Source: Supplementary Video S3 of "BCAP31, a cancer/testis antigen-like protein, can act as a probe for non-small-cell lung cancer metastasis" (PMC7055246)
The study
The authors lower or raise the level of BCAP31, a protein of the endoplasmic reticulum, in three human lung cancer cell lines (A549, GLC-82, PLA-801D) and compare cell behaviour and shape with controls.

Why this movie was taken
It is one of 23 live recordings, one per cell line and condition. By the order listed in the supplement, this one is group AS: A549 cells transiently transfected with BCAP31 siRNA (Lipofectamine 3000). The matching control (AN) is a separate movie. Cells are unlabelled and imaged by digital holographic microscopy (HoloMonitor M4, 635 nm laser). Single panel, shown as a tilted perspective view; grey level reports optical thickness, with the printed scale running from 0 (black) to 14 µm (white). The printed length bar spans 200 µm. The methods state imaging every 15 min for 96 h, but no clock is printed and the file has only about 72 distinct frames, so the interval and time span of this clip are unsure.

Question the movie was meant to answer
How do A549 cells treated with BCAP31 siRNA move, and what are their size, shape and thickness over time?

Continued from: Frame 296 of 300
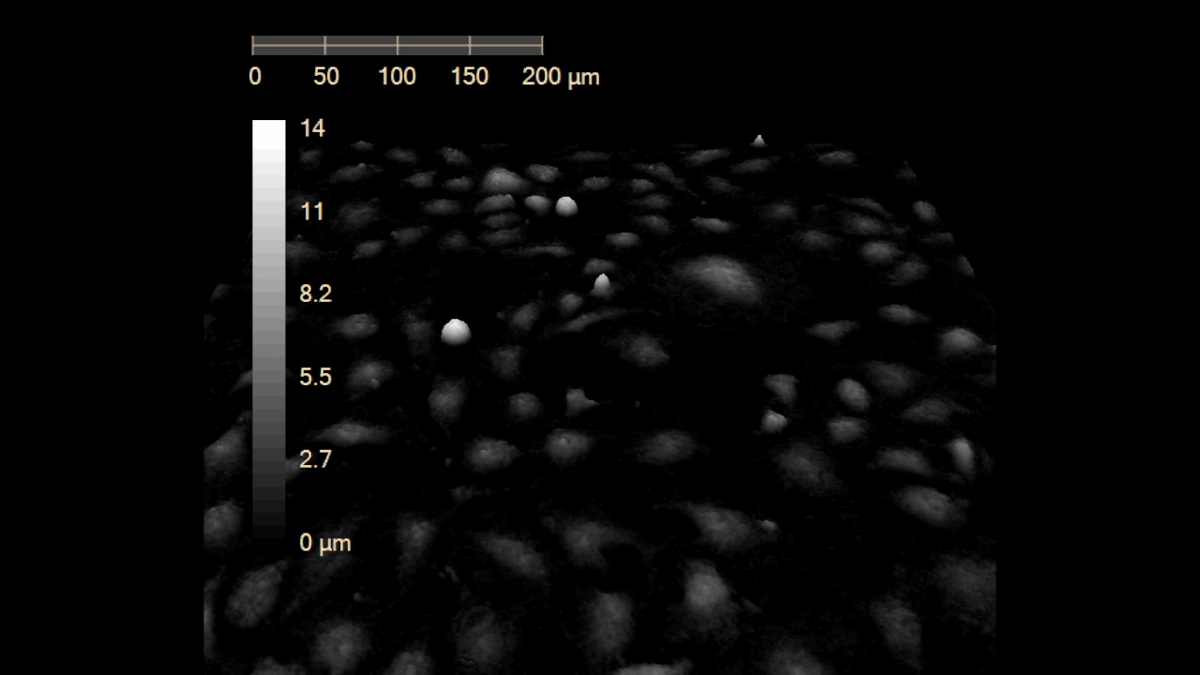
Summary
These A549 cells alternate between two mechanical states. In interphase they are spread, mostly 3 to 4.5 µm in optical thickness at the peak, and crawl by making protrusions and retracting tails (frames 1 to 19 onward). For mitosis they gather into spheres of mostly 11 to 13 µm, divide, and flatten again. In other cells, cortical actomyosin tension, osmotic pressure and adhesion remodelling drive this cycle; none of these is labelled here.

About 25 divisions can be followed, from the near-left cell by frame 49 to the compact central cell at frame 289, with four completed between frames 235 and 247. Most daughters flatten within one to three recordings, and two spheres are still undivided at frame 296. The culture becomes more crowded but never a continuous sheet. A few bodies do not follow the cycle: a right-hand cell that became two-lobed, then jagged (about 103 to 271), and small compact ones at the right-centre.

The file holds 50 distinct recordings. Most spheres are seen unsplit in only one or two of them. A549 mitosis took about 30 min from entry to anaphase elsewhere (PMC3180452), so a spacing of 15 to 30 min is plausible, but it is not measured.

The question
The movie answers partly. The siRNA-treated cells crawl individually in differing directions, with repeated changes between spindle, wedge, crescent and dome (19, 121, 211, 296). With drift removed, linked cells shift sideways by a median of about 1.4 µm per recording, with a long tail of faster steps. Median peak thickness drifts from 3.7 to 3.2 µm as the count of visible cells rises from roughly 80 to 110. True speeds need the interval, and perspective prevents reliable areas. Optical thickness also includes cell density.

The AN control looks much alike: about 1.3 µm per recording, 3.4 to 3.2 µm, roughly 95 to 115 cells, and about eighteen divisions, with its own jagged bodies and a long-lived thick cell. Rounding, division and jagged bodies are therefore not special to knockdown. With one field each, no knockdown measurement and different starting layouts, small differences cannot be attributed to BCAP31. Other work reports weaker migration and less proliferation in lung cancer cells after its knockdown (PMC8960194); this pair of movies neither confirms nor excludes that.

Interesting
One very broad cell toward the back hardly moves, apart from slow field drift, and never visibly divides (1 to 296) while others around it do. It could be polyploid or senescent. I am sure of its persistence, not of the cause. DNA content, lamin B1 and senescence-associated β-galactosidase staining would test this, with its frequency compared against control.

The compact central cell first looked arrested or poorly attached, yet it sank slowly from about 9 to 4 µm, thickened again and divided (1 to 289); the front cell switched repeatedly between compact and elongated (103 to 271). Compact shape is therefore no sign of death here. Slow or unstable adhesion, perhaps through altered integrin delivery to the surface, is a guess. Paxillin imaging and surface integrin measurements with BCAP31 rescue would test it.

Sister pairs respread at different rates, and even two sisters differ (199, 247, 289). This could reflect unequal adhesion, neighbours or cortical relaxation. I am moderately sure, given coarse sampling. Imaging every minute with actin and adhesion markers, in knockdown and control, would show whether the variation is real and depends on BCAP31.

